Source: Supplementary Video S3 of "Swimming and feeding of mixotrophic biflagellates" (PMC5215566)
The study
The authors film two species of haptophytes, single-celled marine algae that both photosynthesise and capture prey, measure the water flow around them, and model how the arrangement and beat of the two flagella relate to swimming, exposure to flow-sensing predators and prey capture.

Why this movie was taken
It is a recording used for flow measurement (micro particle image velocimetry) around one of the species, Prymnesium polylepis. The cell is untreated and swims freely in a shallow chamber. Besides the cell body (about 9 µm long), the species has two flagella and a thin front appendage, the haptonema; whether these can be made out here is not certain. The water is seeded with neutrally buoyant 300 nm polymer spheres as flow tracers. Single greyscale panel, 100x DIC objective, no fluorescence; focal depth about 1 µm. The species was recorded at 1000 frames per second and the movie is slowed 100 times, so frames are probably 1 ms apart; no clock is printed. Scale bar 10 µm.

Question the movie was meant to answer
How does the cell move, and how does the surrounding water, shown by the particles, move as it swims?

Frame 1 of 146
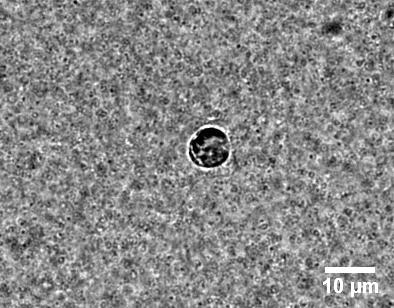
This is a single *Prymnesium polylepis* cell, a haptophyte that photosynthesises and also captures prey, suspended in water seeded with 300 nm spheres that follow the flow. In haptophytes, dynein-driven bending of the two flagella pushes on the water, while the haptonema is a separate, microtubule-supported filament arising between the flagellar bases [PMC6398456]; a long haptonema serves prey capture [PMC12423646]. At this size viscosity overwhelms inertia, so the cell moves only while its flagella work, and thrust balances drag almost instantly. Where the flagella push relative to the body therefore sets swimming speed, how far the disturbance reaches toward flow-sensing predators, and whether water is drawn past the prey-catching surfaces. The tracers are there to reveal that flow.

Here the cell is intact and rounded, roughly 8 µm across and sharply outlined, so its body lies near the thin focal plane. The dense lobes around a paler interior are probably chloroplasts packed against the cell's edge, with other organelles between them. Beside one flank a faint filament seems to leave the body, turn sharply and run back along it, probably a flagellum caught mid-bend, though one frame among so many tracers cannot confirm it. The haptonema cannot be identified. The spheres surround the cell on all sides, but one frame cannot show whether it is swimming, which end leads, or how the water moves.

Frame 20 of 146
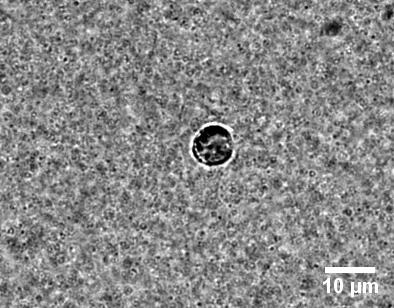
The cell is swimming, and at least one flagellum is visibly driving against the water. Its body has advanced about 0.8 µm in 19 ms, roughly 40 µm/s if frames are 1 ms apart, but not evenly: it moves at about 55 µm/s near the start, slows to 20–30 µm/s around 14–16 ms, then picks up again. With negligible inertia, that dip reports a fall in thrust. The internal pattern is nearly unchanged, so the body mostly translates.

The first flagellum can now be followed. It leaves near the leading side, turns in a sharp hook beside one flank and trails behind in a wave. The hook slides rearward and opens over about 10 ms, until the basal part is nearly straight and swings out, just as the cell slows. This fits dynein-driven bends travelling from base to tip, as both flagella show in a stuck cell of this species filmed for the same study. Faint arcs on the opposite flank from about 8 ms onward probably belong to the second flagellum. Force applied on both flanks should push water backward and carry the cell forward.

No sphere is easy to follow by eye, but their averaged displacement shows water beside the body moving rearward, at roughly 5–15 µm/s, while far water is still. The haptonema is not recognisable.

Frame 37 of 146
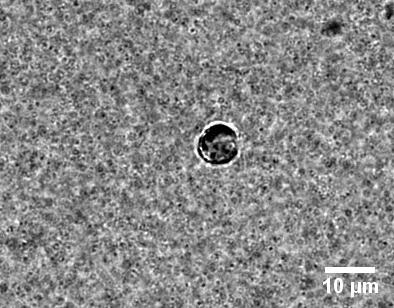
The cell is in a sustained fast phase. It covers about 1 µm in 17 ms, near 60 µm/s if frames are 1 ms apart, reaching that speed within about 2 ms and holding it until it slows in the last 2–3 ms. The dense clump far from the cell hardly moves, so this is propulsion rather than chamber drift. The slow-then-fast sequence shows thrust pulsing. Haptophytes with a long haptonema drive themselves with continuous undulations rather than a separate power and recovery stroke [PMC12423646], so the pulse probably marks a favourable phase of bends passing along both flagella.

Both flagella show briefly and almost together: an oblique filament trailing from the first flank a few milliseconds in, then a pale oblique line on the opposite flank within 2–4 ms. This fits two flagella working beside the body at the same time, though each crosses the thin focal plane too briefly to fix their relative phase.

The internal granules rearrange faster here than in the previous slow phase, so the body probably rolls or rocks as thrust peaks. The averaged tracers show water ahead of the cell carried forward at about 20 µm/s and water beside the first flank driven rearward at a similar rate; the other flank is not resolved. The haptonema is not seen.

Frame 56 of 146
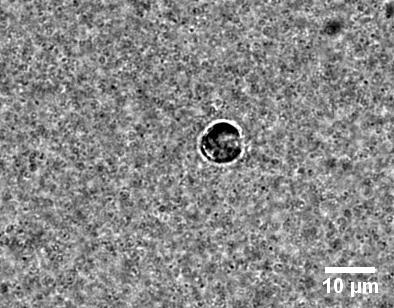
The cell passes through another slow phase and back into a fast one, again pointing to pulsed thrust. It covers about 0.8 µm in 19 ms, or 40 µm/s at 1 ms per frame, moving at only 20–35 µm/s for roughly the first 9–10 ms and near 50–55 µm/s afterward. The slowest point comes about 29 ms after the previous one, a first hint of a regular beat.

The first flagellum reappears as a short, straight dark line along the front flank during the slow phase, much as its straightened base did in the earlier slow phase. The flagellum is therefore probably in the same part of its wave each time the cell slows. A faint oblique line and pale loop off the other flank may belong to the second flagellum. Short bright streaks sit just off the leading face beside a break in the cell's outline. They are probably flagellar bases, though a haptonema base cannot be excluded. The interior holds steady while the cell is slow, then changes quickly as it speeds up.

Water beside both flanks moves rearward on average, at roughly 15–20 µm/s, while distant water stays still, so the push acts on both sides of the body.

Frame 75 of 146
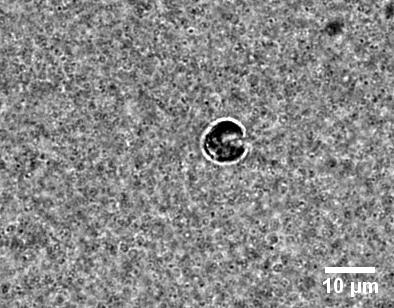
The cell finishes its fast phase and slows again, and the rhythm now looks regular. Its body covers about 0.5 µm in the first 9 ms, near 55 µm/s if frames are 1 ms apart, then only about 0.2 µm in the last 10 ms, at 20–30 µm/s. It never quite stops. The slowest points so far lie near 14, 43 and 72 ms, 28–29 ms apart, which corresponds to about 35 cycles per second. That is a plausible flagellar beat rate, so each surge is probably one beat.

The second flagellum comes into focus 4–8 ms into the interval, extending outward and rearward from its flank in a long, gentle curve just before the cell slows, then drops from view. A faint, pale line near the opposite rear flank some 10 ms later might be part of the first flagellum, but could equally be a row of spheres.

The break in the outline stays at the leading face, with fine streaks ahead of it, supporting flagellar insertion at the front; a haptonema cannot be distinguished. The interior barely changes while the cell is slow. Water on both flanks moves rearward on average at about 10 µm/s, and water ahead is nearly still, consistent with weak thrust for half the interval.

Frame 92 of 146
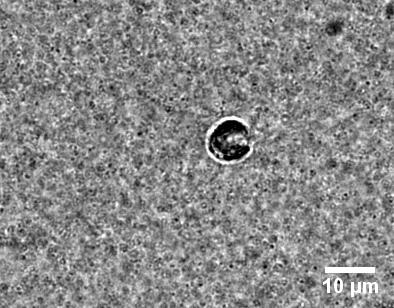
The cell enters its next fast phase on schedule. It starts slowly, climbs to about 60 µm/s within 5–6 ms and holds close to that until the end, covering about 0.9–1.0 µm in 17 ms at 1 ms per frame. This supports the picture of one thrust pulse per beat, recurring every 28–29 ms, with both flagella probably pushing in the same part of the cycle.

The body also turns slightly with the surge. Around 8–12 ms into the interval its dark-spotted part becomes more uniform and the pale channel toward the front broadens and turns granular, whereas the interior was almost constant during the preceding slow phase. Because the change comes with the thrust, a small roll or rocking of the cell explains it better than slow focus drift.

A short oblique line appears beside the first flank about 11–13 ms in, then fades, probably a flagellar segment sweeping through focus. Fine streaks remain at the leading face without identifying a haptonema. On average, water ahead is carried forward at about 20 µm/s, as in the earlier fast phase, and water on both flanks moves rearward at 10–15 µm/s.

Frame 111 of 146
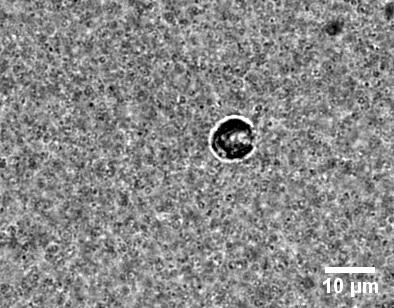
The cell slows through another low-thrust phase and begins to recover. It advances about 0.7 µm in 19 ms, just under 40 µm/s at 1 ms per frame: its speed falls from the previous surge to about 20–30 µm/s around 9–11 ms in, then climbs back to about 50 µm/s. This minimum comes 29–30 ms after the last, so the beat rhythm continues.

The second flagellum flashes into focus 1–2 ms into the interval, trailing rearward from its flank in nearly the same gentle curve seen 31 ms earlier, again shortly before the cell slows. Its return at the same point of the cycle ties the body's rhythm to the flagellar beat. Short bright arcs beside the front flank from about 9 ms may be flagellar segments or tracers in focus. Fine streaks ahead of the leading face could be flagellar bases or the haptonema; they are too faint to decide.

The interior stays almost constant until the cell speeds up again, as expected if the small turns of the body accompany thrust. Averaged over this mostly slow interval, water ahead is nearly still, while water on both flanks still moves rearward at about 10 µm/s.

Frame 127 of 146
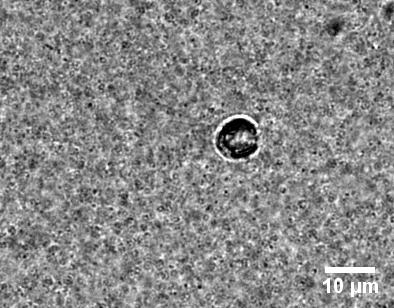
The cell peaks early and then loses speed, completing another fast phase. It reaches about 65 µm/s within the first 2 ms at 1 ms per frame, then declines almost steadily to 30–35 µm/s, covering about 0.8 µm in 16 ms, an average near 50 µm/s. The fast phase is shorter and more sharply peaked than earlier ones, but it falls in step with the 28–29 ms rhythm.

The second flagellum again comes into focus on its flank about 10–13 ms in, trailing rearward in a long curve that bends back on itself. Its two earlier appearances were about 29–32 ms and about 60 ms before, each while the cell was leaving its fast phase. The repeated timing supports one wave cycle per surge. A short bright streak beside the front flank and a faint curved line off the same side about 5 ms in may be further segments, but are too brief to identify.

Inside the cell, the lower dark lobe becomes streaked and the pale region more granular, chiefly in the first few milliseconds when the cell is fastest, again fitting a small thrust-driven roll. The gap at the leading face narrows to a notch. The haptonema is not identifiable. Water ahead is carried forward at about 10 µm/s on average; the flank flow is too weak to resolve in this interval.

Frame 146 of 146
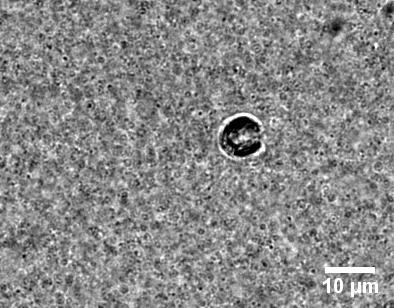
The cell passes through its slow phase and then surges again. It creeps at 10–35 µm/s for roughly the first 10 ms, slowest about 29 ms after the previous minimum, and makes most of its 0.6–0.9 µm advance in the remaining 9 ms. The rhythm of one surge per 28–29 ms has now held through the whole recording.

The second flagellum is in view for longer than before: a thin, curved line trails rearward from its flank during the slow phase and fades as the surge begins. With an undulating flagellum there need be no separate stroke to finish; the curve is probably one stage of a travelling wave that gives little net thrust.

On that same flank, one tracer holds its place along the swimming axis through the slow phase, then shifts rearward by about 0.4 µm in the last 6 ms while the cell surges forward. This exceeds typical diffusion and agrees with the averaged tracers, which show water ahead moving forward at about 10 µm/s and rearward motion beside the body that is clearest, near 15 µm/s, along the other flank.

The gap at the leading face widens, its rim becomes prominent and the interior changes quickly during the surge, from a roll or rocking of the body. The haptonema is never identified.

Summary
The *Prymnesium polylepis* cell swims by sending bends along flagella held beside its body. Viscosity dominates at this size, so its advance follows flagellar force almost instantly. From frame 1 to frame 146 (about 145 ms at 1 ms per frame), the body covers roughly 5.5–7 µm along a nearly straight path, averaging about 40–45 µm/s. A distant clump shifts only about 0.5 µm the same way and far water is still on average, so drift explains little.

The advance is uneven but regular. Speed rises to about 55–65 µm/s and falls to about 20–30 µm/s every 28–29 ms, with slow points near 14, 43, 72, 101 and 130 ms. This is about 35 cycles per second, probably one flagellar beat per surge. The flagella come in and out of focus: one shows a hook that opens over the first 10 ms; the other trails into view near 60–64, 93–94 and 121–124 ms, each time before or as the cell slows. From about 35–50 ms a break in the outline appears at the leading face, probably where the flagella insert.

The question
The movie answers most of it. The cell moves in one direction without an obvious turn, surging once per beat. Flagella are glimpsed on both flanks, though never through a full cycle.

The water's motion is hard to see by eye, but averaging tracer displacements around the moving cell reveals it. Water ahead is carried forward at about 10 µm/s, and water on both flanks moves rearward at about 10–25 µm/s within roughly 10 µm of the swimming axis. Just behind the body it moves forward on average, though this varies strongly. The disturbance is close to noise by about 20 µm. This is the pattern expected when two flagella push water back beside a body that drags water forward; in other breaststroke-type swimmers three such forces make the flow die away quickly [PMC12423646]. Water ahead moves fastest, about 20 µm/s, when the cell does and nearly stops when the cell slows. The haptonema's role is not shown.

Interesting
First, the speed pulses strongly although haptophytes with a long haptonema use undulating flagella rather than separate power and recovery strokes [PMC12423646]. Two flagella beating roughly in step would make their thrust rise and fall together; if they were half a cycle apart, the surges should largely cancel. I am confident of the rhythm, which two ways of tracking the body and the water ahead all show, but less sure of the flagellar phase. A stuck cell of the same species repeats its wave in about 18–19 frames, so the beat may differ between cells or when attached. Imaging both whole flagella of a free swimmer would test this.

Second, the cell's interior changes appearance in steps, fastest during the surges near 27, 55, 83, 115 and 143 ms and hardly at all during most slow phases. Gradual focus drift or organelle movement would not keep that timing. The body probably rolls or rocks a little with each beat, perhaps because the strokes are slightly out of plane, and steady rolling could help keep the path straight. A beat-driven tilt through the focal plane could look similar. Three-dimensional tracking of chloroplasts would separate these.

Third, the dark peripheral lobes, probably chloroplasts, leave a pale interior opening toward the leading face by frame 75. This could be a front depression or organelle-free zone around the flagellar bases. The opening recurs, but its identity is uncertain, and focus affects it. Focal stacks, chloroplast autofluorescence and electron microscopy would show its structure.

